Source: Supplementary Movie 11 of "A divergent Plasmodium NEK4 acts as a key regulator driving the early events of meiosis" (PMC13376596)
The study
In Plasmodium, meiosis starts in the zygote just after fertilisation, while the round zygote prepares to become an elongated, motile ookinete. The authors ask what NEK4 does in this period, using live imaging, expansion and electron microscopy, and gene knockout.

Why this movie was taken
It is a magnified view of representative cells from a wider-field movie (Supplementary Movie 10) of living zygotes in which the nek4 gene is deleted (Pbnek4-ko), filmed 4 hours after gametocyte activation. Matching control movies (8 and 9) show zygotes with GFP-tagged NEK4 at the same stage. Blue is Hoechst, which stains DNA and so marks the nucleus; the grey image appears to be transmitted light showing the cells. No GFP marker is listed for this movie. It is a single panel with two round cells in view. The printed clock is minutes:seconds from the start of filming and runs from 00:00 to 01:30; playback is 20 times real speed. Scale bar 5 µm.

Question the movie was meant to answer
In zygotes without NEK4, what do the position and shape of the nucleus within the cell do over this time?

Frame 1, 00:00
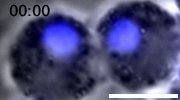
These are two malaria parasite zygotes, each formed when a male gamete fertilised a female gamete, as happens in the mosquito gut. Known work shows that the zygote then replicates its DNA and enters meiosis inside an intact nuclear envelope. Meanwhile it builds an apical pole with microtubules beneath its surface, from which the motile ookinete grows out over about a day. NEK4 is required for zygote differentiation and meiosis [PMC11414920]. In other organisms, such as fission yeast, dynein pulling along cytoplasmic microtubules drags an elongated meiotic nucleus back and forth, helping homologous chromosomes pair [PMC4359684]. A similar pull could move or stretch the zygote nucleus here, so the test is whether the nucleus stays still and round without NEK4. A tip alone would not prove a pull: early ookinete stages can have nuclear tails, probably pushed out by a microtubule inside the nucleus [PMC12822446].

At 4 hours after activation, both mutant cells are still round, about 6.5 µm across, with no apical protrusion. Each has one compact, rounded nucleus, roughly 2.5 µm wide, lying off-centre near the cell edge, with no drawn-out tip. Hoechst looks smooth, but its display is saturated over much of each nucleus, so this does not show whether chromosomes have condensed. Dark cytoplasmic granules probably include haemozoin pigment. The off-centre position alone does not reveal a pulling force; only the following frames can test for movement.

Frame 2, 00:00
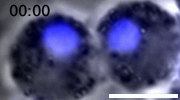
Neither mutant zygote has visibly changed, because this is the same image held on screen: the movie consists of separate pictures ten seconds apart. The match in nuclear outline, position and granules therefore says nothing about forces on the nucleus or about the loss of NEK4, and serves only as a baseline. If a force acts on the nucleus later, its edge should move relative to the cell border, or draw out into a tip. If the whole cell merely drifts or rolls, nucleus and cell border or granule pattern should shift together. Any back-and-forth motion faster than ten seconds would go unseen.

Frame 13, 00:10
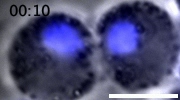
The first mutant nucleus stretches toward the neighbouring zygote, while both nuclei keep their off-centre places in a mobile cytoplasm. Its length-to-width ratio rises from about 1.2 to 1.4 as the edge facing the neighbour advances by roughly 0.2-0.3 µm; the opposite edge stays where it was, and the leading end remains blunt. The other nucleus shifts by about 0.2 µm away from the nearby outer margin and looks squarer, with a flatter side next to a cluster of granules. Neither draws out a tip or travels across its cell.

Granules have rearranged throughout both cells, including beside the nuclei and along the cell edge, probably through thermal jostling and slow cytoplasmic flow, with perhaps a small focus change. They make poor landmarks, so the cell border is the safer reference. The stretch could come from passive deformation by moving cytoplasm, a slight tilt of the cell or a brief pull. A sustained pull should carry the edge further in the same direction.

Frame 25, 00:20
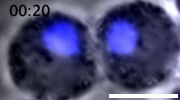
The first mutant nucleus does not keep stretching in the direction it took before, which argues against a sustained pull. Its edge that had advanced toward the neighbouring cell draws back by roughly 0.2 µm. The nucleus becomes more compact, its length-to-width ratio falling from about 1.4 to a little over 1.2, with a straighter side along the cell margin and one blunt corner, but no drawn-out tip. In the other zygote, the squarish nucleus softens its corners and becomes slightly oval, with almost no net movement.

The granules have again rearranged: a clump beside the first nucleus has dispersed, and dark material now lies along its opposite flank. The nuclear envelope may therefore be dented and released by the cytoplasm and organelles crowding it, though a weak pull that let go, or a slight roll or focus change, could also alter the outline. With images ten seconds apart, a faster back-and-forth motion could be missed, but any net displacement so far is small compared with the cell's width.

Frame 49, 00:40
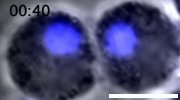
The first mutant nucleus relaxes toward round, while the second resumes a slow shift. In the first zygote, the straight side and blunt corner are already softer by 00:30, and the length-to-width ratio is below 1.2 by 00:40. Its edge toward the neighbouring cell has moved out again by only about 0.1 µm, less than half of what it lost earlier. In the other zygote, the nucleus moves about 0.15-0.2 µm, again away from the nearby outer margin as in the first ten seconds, and becomes nearly round. Neither nucleus forms a tip or crosses its cell.

Where the two cells face each other, their margins also shift slightly and granules reshuffle, so cell-surface flexing and crowded cytoplasm could account for these small nuclear changes, though a slight tilt or roll could contribute. The cells thus have mobile contents without a large nuclear excursion. This is consistent with a missing NEK4-dependent force, but only the NEK4-GFP controls can show whether such a force normally acts at this stage.

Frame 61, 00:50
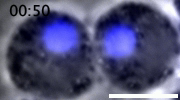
Both mutant nuclei shift bodily by a fraction of a micrometre, in different directions, without crossing their cells. The first nucleus moves about 0.25 µm away from its neighbour and toward the nearby outer margin: its facing edge retreats by 0.3 µm while the opposite edge advances by about 0.15 µm, so it also becomes slightly rounder. The second nucleus moves about 0.15 µm along the side facing its neighbour without broadening, and again has flatter sides, with granules lying along one of them. It is now nearly 0.5 µm from where it began, with less than half of that matched by a shift of the cell itself, so its movement is a slow creep rather than jostling about a fixed point. Neither nucleus forms a tip.

The cell surfaces flex too: the gap between the zygotes narrows beside the nuclei, and dark granules regroup along the first cell's far margin. Moving cytoplasm, a flexible cell edge or slight cell rolling could shift the nuclei this far. The first nucleus's facing edge has now moved out and back twice. That might reflect weak active forces, but its range is small beside the large meiotic nuclear sweeps known in fission yeast.

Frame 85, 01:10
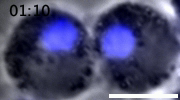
The first mutant nucleus changes shape again but is not carried across the cell. It stays nearly round until 01:00. By 01:10 the side facing the cell interior has flattened, the flank toward the nearby cell margin has become oblique, and a blunt shoulder juts about 0.15 µm away from the neighbouring zygote. The shoulder does not narrow into a tip, and the overall length-to-width ratio stays near 1.1, so this is a change of contour rather than a stretch. The nucleus's opposite edge hardly moves.

The whole first zygote shifts by about 0.2 µm over the same ten seconds, roughly in the shoulder's direction. Its far margin becomes more angular, and the granules gathered along it at 01:00 spread out again. The shoulder may therefore simply follow the moving cell while the rest of the nucleus lags, though squeezing by cytoplasm, a brief, weak pull or a slight tilt could look similar. The second nucleus becomes slightly longer by 01:00 and round again by 01:10, ending about 0.1-0.15 µm further along its slow drift. NEK4 loss therefore leaves the nuclear outline changeable; whether the shoulder lengthens or relaxes should help show whether a force persists.

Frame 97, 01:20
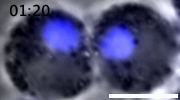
The first mutant nucleus loses its blunt shoulder within ten seconds rather than lengthening it, and the flattened side facing the cell interior bows out again. It does not simply round up: it becomes slightly oval, with its length-to-width ratio rising from about 1.1 to 1.25 and its long axis slanting toward the lower part of the neighbouring zygote. The edge facing the neighbour advances by about 0.15 µm as the shoulder withdraws by a similar amount, so the nucleus shifts slightly toward that zygote, within the range it has occupied throughout. This argues against a sustained pull on the shoulder, but does not separate a brief squeeze from a short-lived pull or a tilt.

Granules now touch both nuclei. One lies at a small notch in the first nucleus, and others sit against the second, which creeps about 0.15 µm further along the side facing its neighbour with little change of shape. The granules may press on the envelope, though a granule overlying the nucleus could mask Hoechst and mimic a dent. The first zygote's margin beside its nucleus also straightens, while granules gather along its far side. Without NEK4, then, the cytoplasm remains mobile and the nuclear outline changeable, but neither nucleus forms a tip or crosses its cell.

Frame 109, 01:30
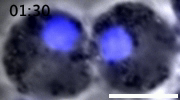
Both mutant zygotes end the recording with their nuclei still off-centre; the first becomes nearly circular and the second takes its largest single step. In the first zygote, the small notch disappears and the dark granules near it now form a separate clump, which fits a dent that sprang back, or a granule that no longer masks Hoechst; nucleus and cell both shift about 0.2 µm away from the neighbour. The second nucleus narrows, lengthens slightly parallel to the facing cell margins and moves about 0.2 µm toward its neighbour and along that side. One flank is oblique and dark material lies against its edge, but the narrower end stays blunt. Crowding by cytoplasm, cell tilt or a weak pull could all produce this.

Over 90 seconds, then, neither nucleus forms a tip or sweeps across its cell, but the second has crept about 0.9 µm in a fairly constant direction. Its cell moved about 0.45 µm, leaving roughly 0.5 µm relative to the cell, at nearly constant distance from the cell's centre. If the NEK4-GFP controls move further, NEK4 could be needed to build or attach pulling machinery, or the mutants may simply have failed to enter the meiotic programme; this movie cannot distinguish these.

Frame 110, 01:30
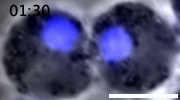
Neither mutant zygote has visibly changed, because the final image is being held: nuclei, granules and cell margins match the previous view, and the clock still reads 01:30. This stillness says nothing new about forces on the nucleus or about NEK4.

The conclusion therefore rests on the ten images spanning the preceding 90 seconds, in which both nuclei stayed compact and off-centre while the cytoplasm around them kept moving. Single edge shifts of about 0.2 µm are close to the resolution limit of light microscopy, so none of them alone can be assigned to a squeeze or a pull. The second nucleus's cumulative creep is larger than that, but it keeps nearly the same distance from its cell's centre, as a slow roll would produce. The absence of a large excursion or a drawn-out tip is the firmer result. It fits a missing NEK4-dependent force, but two cells seen briefly in one plane cannot exclude rarer movements, faster ones or movement in depth.

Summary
Each mutant zygote keeps one compact, off-centre nucleus inside mobile cytoplasm. In *Plasmodium*, the fertilised cell normally replicates its DNA, enters meiosis within an intact nuclear envelope and builds the apical pole from which the ookinete grows; NEK4 is required for zygote differentiation and meiosis [PMC11414920]. At 4 hours, both cells are round, about 6.5 µm across, without a protrusion.

Granules rearrange within each ten-second interval while the nuclear outlines change slightly and reversibly. The first nucleus stretches most at 00:10, to a length-to-width ratio of about 1.4, and is rounder from 00:30. It forms a blunt shoulder at 01:10, is briefly oval at 01:20 and nearly circular at 01:30. The second is slightly elongated at 01:30.

The second nucleus creeps about 0.9 µm in a fairly constant direction while its cell shifts by about 0.45 µm, leaving roughly 0.5 µm relative to the cell. The first moves only about 0.3 µm while its cell drifts about 0.6 µm, so it too is displaced by roughly 0.5 µm relative to its cell, as a lag behind the moving cell body.

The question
Without NEK4, both nuclei stay compact, rounded to slightly angular, and off-centre. Neither crosses its cell, sweeps back and forth over a large distance or draws out a tip. The 00:00, 00:50 and 01:30 images show this best; 00:10 and 01:30 show the modest shape changes.

The two matching NEK4-GFP zygotes (Supplementary Movie 9) look different. Their nuclei move about 0.25-0.3 µm relative to the cell in each ten-second interval, against 0.1-0.15 µm in these mutants, and range over 0.9 and 1.7 µm. They are oblong or wedge-shaped for most of the time, with average length-to-width ratios of 1.3-1.45 against 1.1-1.2; one travels round its cell and the other swings out and back. The pair-to-pair contrast is therefore clear, but these mutant nuclei are among the rounder ones in their field. A rough comparison of 9 mutant and 15 control cells in the wider movies gave overlapping movement and elongation, although several nuclei were faint or out of focus. The movie answers the descriptive question for two cells in one plane; a population difference needs careful three-dimensional tracking. With no microtubule marker, it cannot show whether a pulling force is missing.

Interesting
1. The second nucleus swings around its cell by roughly 25 degrees between 00:00 and 01:30 at almost constant distance from the centre. The granule pattern in the first and last images fits a turn of about 20 degrees the same way, which favours whole-cell rolling over residual nuclear transport; intermediate images are too rearranged to confirm it. Three-dimensional imaging with a surface mark and a microtubule label, with and without microtubule depolymerisation, would separate them.

2. Both zygotes keep a granule-poor region on the side away from the nucleus, clearest in the second cell. The cytoplasm may remain polarised without NEK4, or a large organelle may exclude granules. I am moderately sure of the pattern but not its meaning. Apical-complex, ER and tubulin markers, or electron microscopy, could identify it.

3. Granules keep rearranging while the nuclei move little, so loss of NEK4 does not freeze the cytoplasm. I am confident of the rearrangement but not whether it is thermal or motor-driven. Faster imaging with particle tracking, in control and mutant cells, under ATP depletion or actin and microtubule inhibitors, would test this.

